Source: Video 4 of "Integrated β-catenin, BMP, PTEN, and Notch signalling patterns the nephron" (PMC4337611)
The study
The authors culture embryonic mouse kidneys (dissected at E12.5) on membranes and use drugs, mutants and reporters to ask whether β-catenin signalling has a role in nephron development.

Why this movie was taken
It is a specificity check on the drugs, which may have more than one target. Three whole kidneys are shown side by side: control medium (left), CHIR+IWR1 (middle), CHIR+ICG001 (right). CHIR (CHIR99021) inhibits GSK-3β and is used to raise β-catenin signalling; IWR1 inhibits Tankyrase, acting upstream of GSK-3β; ICG001 blocks β-catenin binding to its co-activator CBP, downstream of GSK-3β. There is no CHIR-only panel. The kidneys carry Pax8-Cre and a Cre-dependent YFP, so green marks cells that have expressed Pax8-Cre and their descendants; Pax8 is used in the paper as a nephron induction marker. Green is overlaid on a grey transmitted-light image. Printed clock 0 to 1700 min, 86 frames, so about 20 min apart. Scale bars 200 µm. Drug doses are not given for this movie.

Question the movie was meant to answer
How do kidney growth and the pattern of YFP-labelled cells over time compare between control, CHIR+IWR1 and CHIR+ICG001?

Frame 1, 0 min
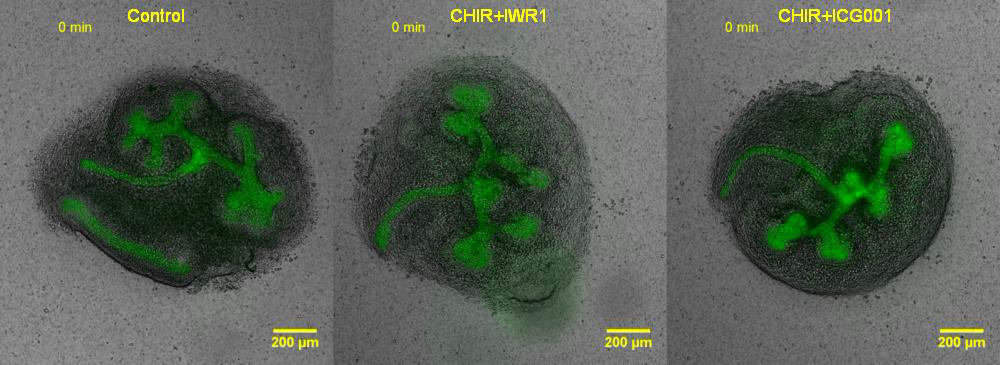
Each kidney is at the early branching stage. The ureteric bud has invaded the metanephric mesenchyme and divided into a small tree with swollen tips, trailing a thin ureter stalk. YFP fills this epithelium, as expected because its parent, the nephric duct, expresses Pax8, so the label here reports ancestry rather than nephron induction. The separate labelled rod at the control's edge is probably leftover nephric duct.

The surrounding mesenchyme is largely unlabelled. From other work, it includes nephron progenitors capping the tips. Bud-derived Wnt9b, acting at least partly through β-catenin, induces some of them to aggregate, switch on Pax8 and Wnt4, and become epithelial renal vesicles. New YFP patches beside the tips would therefore mark induced cells, after a delay for Cre recombination and YFP build-up. No rounded patch is distinct yet, but the CHIR+ICG001 kidney already has faint, blurred YFP bands in its upper and outer mesenchyme. Induction before treatment or tissue autofluorescence could explain them, and they cannot be a drug response.

CHIR should stabilise β-catenin by inhibiting GSK-3β. If that is how it acts, ICG001, which blocks β-catenin–CBP binding downstream, should counter it, whereas IWR1, acting upstream through Tankyrase and Axin, should do so less effectively. Without a CHIR-only kidney, rescue can be judged only against control.

The kidneys do not start matched: the control tree is more branched than either treated one, so each is best compared with its own start.

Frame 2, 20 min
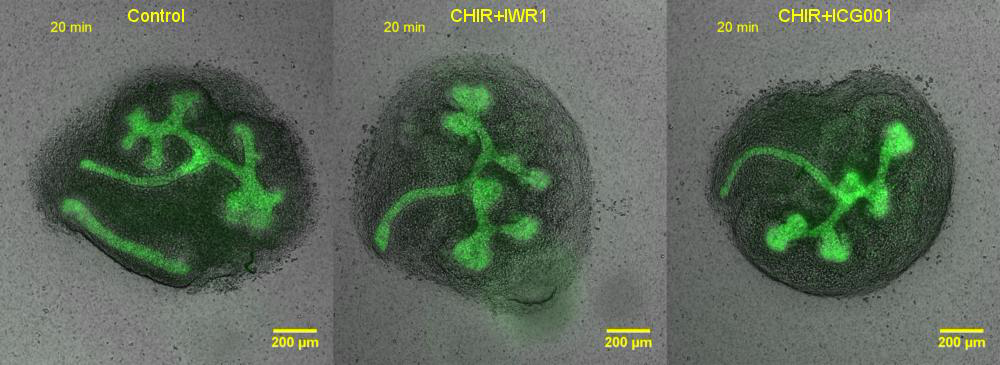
None of the three kidneys has visibly grown or branched in these 20 minutes: the ureteric trees keep the same tips, forks and stalks, and no new YFP patch has appeared in the mesenchyme beside them. That is expected, because ureteric tips in culture usually take many hours to grow and divide.

YFP looks brighter at once in all three kidneys, in tips, old ureter stalk and the control's leftover duct alike. Cells that recombined long ago should hold a fairly steady YFP level, so this shared jump is more likely a change in exposure or display than new Pax8-Cre activity. The faint mesenchymal haze, including the bands already present in the CHIR+ICG001 kidney, is slightly clearer too, and I would not read it as induction.

CHIR can inhibit GSK-3β quickly, but β-catenin build-up, transcription, Cre recombination and YFP synthesis would probably take hours. This frame is therefore effectively a second baseline and says nothing yet about either drug combination.

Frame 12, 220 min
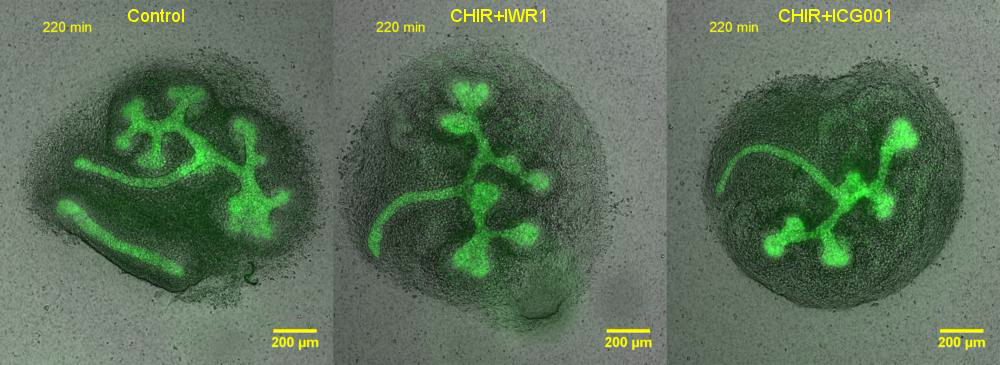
The ureteric epithelium has begun to remodel, most clearly in the control. There, a side bud on the crowded lower tip cluster pushes outward into a short branch, the cluster becomes more lobed, and the tip nearest the ureter stalk broadens as if preparing to divide. In other work, mesenchymal GDNF acting through Ret drives such tip growth; that is probably the case here.

With CHIR+IWR1, the uppermost tip shows a deeper cleft and the lowest one widens into two lobes, so early branching continues. With CHIR+ICG001, the tips keep nearly the same form, but one kidney with a simpler starting tree cannot establish a drug effect.

All three kidneys spread outward somewhat, most obviously with CHIR+IWR1. This probably combines flattening onto the membrane with peripheral cell migration, so larger area is not yet evidence of growth.

No discrete YFP patches have formed beside the tips, so none of the kidneys shows reporter evidence of new nephron induction. The raised haze also extends beyond the tissue, which makes it background.

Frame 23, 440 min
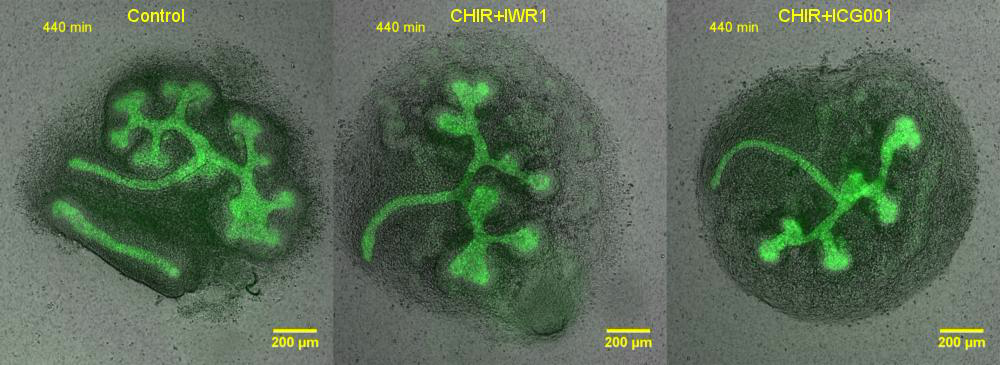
The control's ureteric tree keeps branching. Tips along its upper branches broaden into T shapes, the tip nearest the ureter stalk forms two lobes, and the lower cluster extends its lobes outward. In the angle beside the lower cluster's stalk, a small round body with a dark rim has become visible but carries little YFP, as expected if mesenchymal cells aggregate before the reporter builds up. A fuzzy, more strongly labelled outgrowth also emerges below the ureter junction; it could be a short side bud or induced cells.

With CHIR+IWR1, the tree changes little beyond its lowest tip flaring into two corners, while the peripheral mesenchyme gradually becomes lumpy and faint YFP patches emerge across its upper part, away from the tips. Because they accompany tissue clumps, they are more suspicious than uniform haze: possibly cells starting Pax8-Cre expression as they aggregate. If so, CHIR may be inducing mesenchyme without local bud signals, and IWR1 is not preventing it. They remain too weak to be sure.

With CHIR+ICG001, the mesenchyme stays more uniform. Its faint upper bands and marginal streak were already present at the start, although the upper ones now resolve into a few small spots. Its tips become more lobed, so branching continues, and the kidney spreads further. This hints that ICG001 opposes CHIR better, but unmatched single kidneys keep that provisional.

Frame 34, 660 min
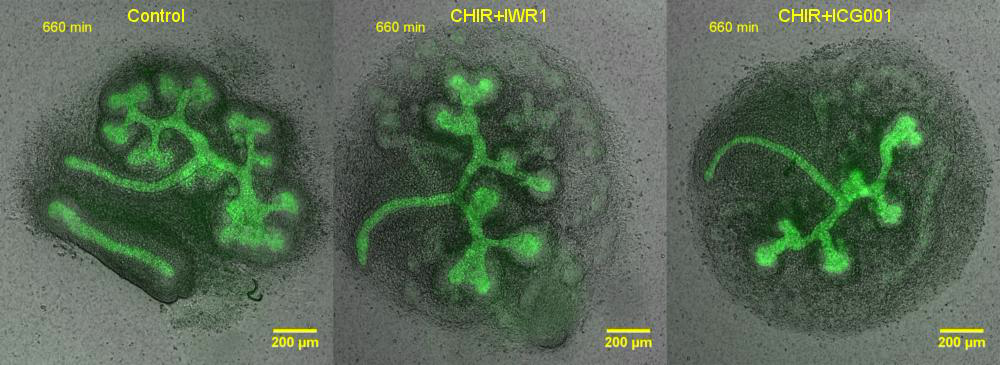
Mesenchymal cells now appear to be forming nephron precursors in all three kidneys, but in different places. In the control, small, weakly labelled round bodies sharpen in the angles beneath the branch tips, including the one beside the stalk of the lower cluster and another under the forked tip of the branch above it. This is where bud signals normally induce renal vesicles.

With CHIR+IWR1, the earlier suspicious patches persist and resolve into many rounded clumps across the upper and outer mesenchyme, with a few near the lower bulge. This strengthens the case for widespread induction away from tips, probably driven by CHIR despite IWR1. The ureteric epithelium still branches: its uppermost and lowest tips deepen their clefts and open into forks.

With CHIR+ICG001, faint, sparse bodies sharpen near the central branches and in the upper mesenchyme, where weak label already existed, and the marginal streak persists. Aggregation is therefore not abolished, but these bodies have not clearly gained YFP. Its ureteric tree also still branches, with a cleft dividing the most distal tip and a side nub lengthening into a finger, while the tissue edge keeps spreading.

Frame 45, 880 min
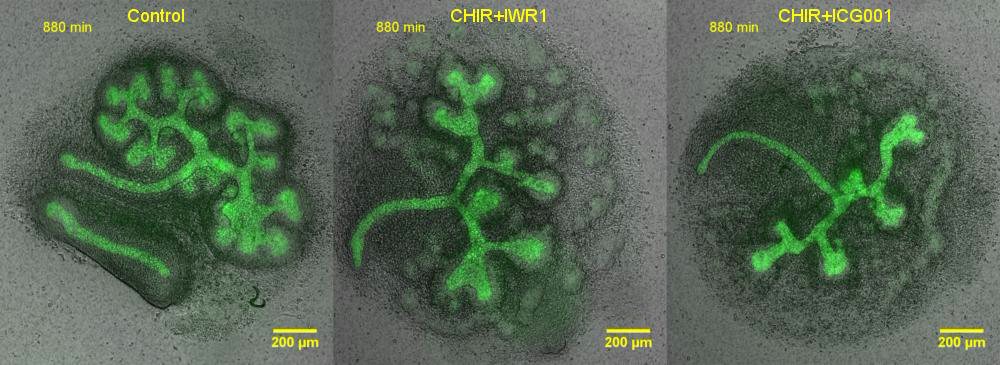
The control's ureteric tips keep dividing as nephrons form beneath them. Clefts deepen between the upper tips, the tip nearest the ureter separates into two lobes, and the lower cluster's lobes spread apart. The labelled body beside that cluster's stalk stays in place with a sharper rim, consistent with a vesicle becoming epithelial, though a lumen is not resolved.

With CHIR+IWR1, the scattered mesenchymal clumps gradually tighten into rounder bodies, more become distinct around the lower margin, and their YFP begins to rise. Continued aggregation and YFP build-up probably explain this, so IWR1 still does not prevent ectopic induction. The tree's uppermost and lowest forks open wide as their arms lengthen, but no other tip divides clearly. Progenitors that would supply GDNF may be diverted into differentiation, though nothing here measures that.

With CHIR+ICG001, the marginal streak becomes lumpier and small upper patches sharpen, but they remain fainter and sparser and do not brighten. That fits partial blockade of CHIR's effect. The ureteric tree branches modestly: the two arms of its distal tip separate, a neighbouring tip starts to split and a thin spur appears on a lower branch. This is less than the control adds, and residual CHIR activity, ICG001 toxicity or the simpler starting tree could explain it.

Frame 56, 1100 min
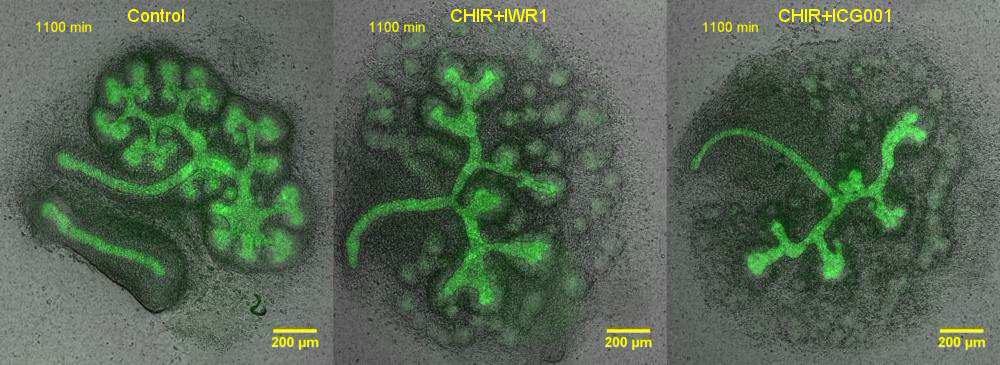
The control keeps branching and inducing nephrons together. Its lower tips lengthen and separate, while the body beside that cluster's stalk gains YFP inside its sharp rim and another small rounded body becomes distinct in the angle below an upper branch. Both sit where bud signals normally induce vesicles, with compact mesenchyme still around the tips.

With CHIR+IWR1, ectopic clumps round up and separate into many discrete, modestly brighter bodies, probably as aggregated progenitors adhere and become epithelial. The ureteric forks gain no clear new division, but their arms lengthen and their bulbous ends taper. That could reflect weakening support from progenitors, though GDNF is not measured.

With CHIR+ICG001, the marginal streak gradually breaks into rounded bodies, and small ones sharpen above the tree's centre. Aggregation therefore continues, but these bodies gain no YFP overall and stay sparser than with IWR1, which favours partial blockade. Its ureteric branches become thinner while the distal fork, the neighbouring split tip and the lower spur all lengthen slightly. Neither combination has restored control-like branching.

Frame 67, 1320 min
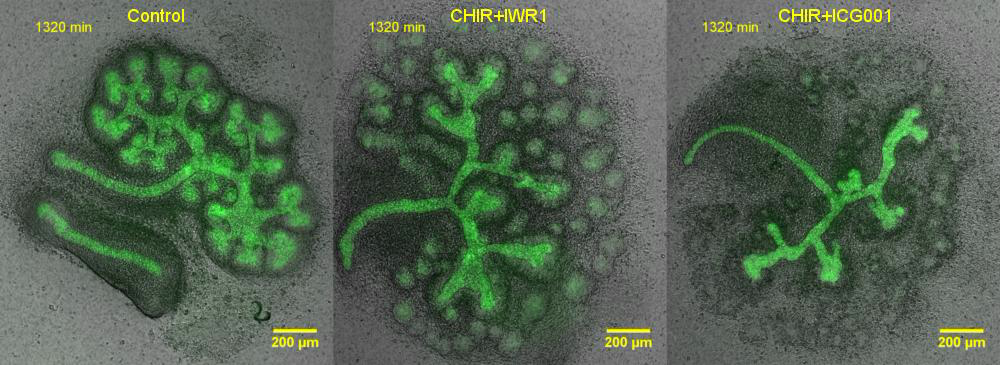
The IWR1 and ICG001 kidneys now diverge in how their induced mesenchyme matures. With CHIR+IWR1, the ectopic bodies keep compacting into round, sharply bounded spheres across the upper, outer and lower mesenchyme, typically about 70 µm wide, and their YFP rises by roughly a third while the ureteric tree hardly brightens. That is expected if aggregates are becoming epithelial vesicles as the reporter accumulates. Few new ones appear, so this looks like maturation of an early induced cohort. Branching has not stopped entirely: the end of the lower side branch flares and starts to split, with a thick collar of mesenchyme still around it, so progenitors may not be fully used up.

With CHIR+ICG001, the marginal streak finishes separating into small round bodies, but they stay dim, and those above the tree's centre gain little YFP or become less distinct. That favours incomplete induction or poor maturation, though toxicity could do the same; its branches also thin.

The control keeps adding branches at an undiminished pace, and new rounded bodies fill the angles beneath its upper tips. Near the junction of ureter and lower branch, a labelled stub rounds into a body beside two existing ones, probably a nephron precursor, though a short bud branch remains possible.

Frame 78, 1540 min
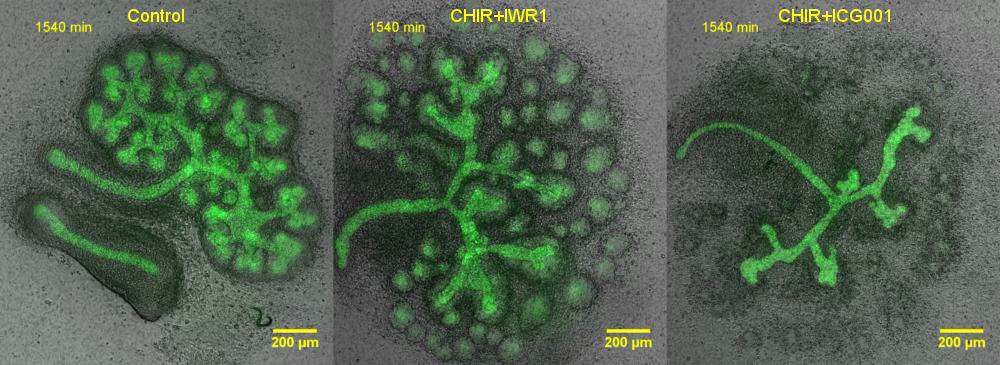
The two inhibitor combinations diverge further. With CHIR+IWR1, the ectopic bodies keep compacting into well-separated, sharply rimmed spheres, and their YFP rises by another third or more, in the outer mesenchyme as well as around the lower branches. The ureteric tree brightens only slightly, so this is mainly reporter build-up in the induced cells. The mesenchymal collars around the ureteric tips also begin to show YFP, suggesting that tip-capping cells are being induced as well. The bodies remain spheres, with no visible elongation into nephron tubules, while the flared end of the lower side branch becomes a short fork.

With CHIR+ICG001, the marginal bodies gradually lose definition and YFP contrast, leaving mottled mesenchyme while the tree stays sharp and its branches thin. Aggregates that fail to become stable epithelium could disperse or die, though some may have left focus. This argues against simple delay, but ICG001 toxicity remains possible.

The control keeps branching and adds labelled bodies above the trunk and beneath upper tips. Its three bodies near the ureter junction persist, including the round one now set off from the stalk, which favours a nephron precursor over a bud branch. Its tips remain capped by compact mesenchyme, so branching and nephron formation can still coexist.

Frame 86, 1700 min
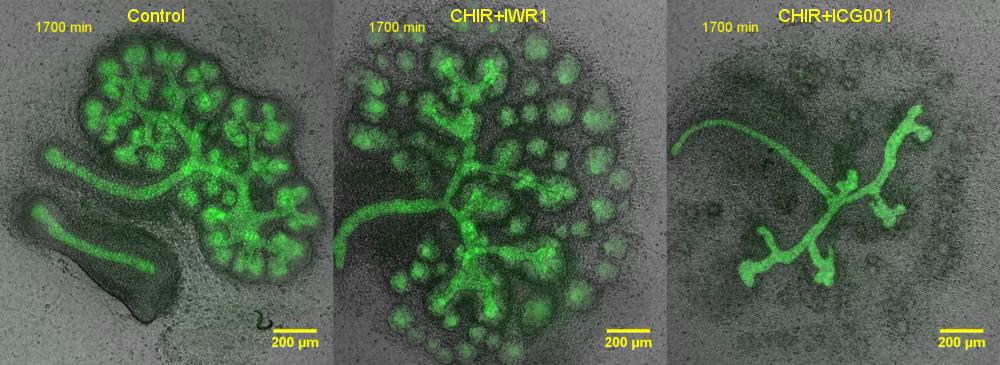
The three kidneys end in different states. In the control, a body near the ureter junction keeps its YFP and gains a sharper circular rim, as expected of a renal vesicle, while small labelled bodies stand out above the trunk and clefts deepen between some upper tips. Branching and local induction still coexist.

With CHIR+IWR1, the ectopic spheres persist and gain YFP strongly in these last hours although the ureteric tree does not brighten. The mesenchymal collars around the ureteric tips become lumpy and labelled, and small bright bodies bead the lower trunk, so induction now reaches cells close to the tree too. No sphere visibly elongates into a tubule; whether any bead has fused with the tree cannot be told.

With CHIR+ICG001, small dark-edged knots remain in the mesenchyme with little YFP around a thin tree that adds no new division. Recombination is permanent, so weak label cannot simply mean Pax8 switching off; few recombined cells, cell loss, dispersal or focus is likelier. The tree has itself dimmed modestly since 660 min, so bleaching may contribute.

Overall, widespread induction despite IWR1 but little lasting induction with ICG001 fits CHIR acting through β-catenin downstream of Tankyrase. Neither combination restores control-like branching, and without ICG001-only kidneys, toxicity remains possible.

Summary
In the normal kidney, ureteric tips and surrounding mesenchyme sustain each other: in other work, mesenchymal GDNF drives branching while bud Wnt9b induces nephrons through β-catenin. In control, branching is clear by 220 min and continues without slowing through 1540 min. Compact mesenchyme still surrounds many tips. A first rimmed body shows by 440 min, and labelled vesicle-like bodies accumulate beside the branches from about 660 min.

With CHIR+IWR1, induction escapes this local control. Faint patches at 440 min become scattered clumps by 660–880 min and about 50 discrete spheres by 1320–1700 min, many far from any tip. Their YFP more than doubles from 880 to 1700 min while the ureteric tree barely brightens, and mesenchyme collaring the tips becomes labelled last. The tree opens two forks by 880 min and splits one more tip by 1540 min. No sphere visibly elongates.

With CHIR+ICG001, weak label is present from the start. Small bodies sharpen around 660–1100 min without gaining YFP, then mostly fade by 1540–1700 min. A few tips divide, mostly by 1100 min, while the branches thin from about 75 to 50 µm. YFP in the ureteric tree reflects its ancestry, so only mesenchymal bodies can report new induction.

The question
Partly answered. Control adds by far the most branches and keeps labelled bodies close to the tree (220, 880 and 1700 min). CHIR+IWR1 spreads outward and fills its mesenchyme with brightening spheres, with few new branches (880, 1320 and 1700 min). CHIR+ICG001 also spreads but ends with a thin tree and almost no labelled mesenchyme (880 versus 1700 min). The control and CHIR+ICG001 trees each lengthen overall by about a quarter from 220 to 1700 min, so they differ in branching more than in stretch.

The contrast in labelling is clear and fits CHIR acting through β-catenin, blocked downstream by ICG001 but not upstream by IWR1. A CHIR-only kidney in another video of this study, with a different reporter, forms similar scattered spheres over similar hours, so IWR1 seems to change little. In other work IWR1 does block ectopic nephrons caused by PI3K inhibition (PMC4400645), so it can act in kidney culture. Pathway specificity is not proven: ICG001 does not restore branching, starting trees differ, there is one kidney each, and matched CHIR-only and ICG001-only controls are missing.

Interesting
1. The CHIR+IWR1 spheres are separate and fairly similar in size, mostly about 55–90 µm, despite a drug reaching the whole kidney. Mesenchyme may set aggregate size itself through adhesion or local inhibition; in cultured progenitors, CHIR-driven aggregation needs β-catenin and appears to use cadherins (PMC11463967). The pattern is clear, the cause a guess. Measure spacing while varying cell density or blocking cadherins, and stain for Six2 and laminin.

2. The ureteric tree thins most with ICG001, where few labelled bodies last, whereas with IWR1 the bulbous tips mainly taper as their arms lengthen. Progenitor loss through nephron differentiation therefore may not explain the thin tree; failed progenitor survival or direct drug effects on the bud could contribute. Moderately sure. Stain Six2 and Ret, measure proliferation and death, and add GDNF.

3. The ICG001 bodies round up but never brighten, then fade, although recombination is permanent. Cells may aggregate without CBP-dependent β-catenin activity but fail to switch on or keep the nephron programme; death, dispersal, bleaching or focal loss could also explain it. Low confidence. Track single cells in z-stacks with a death reporter, and wash out ICG001 midway.

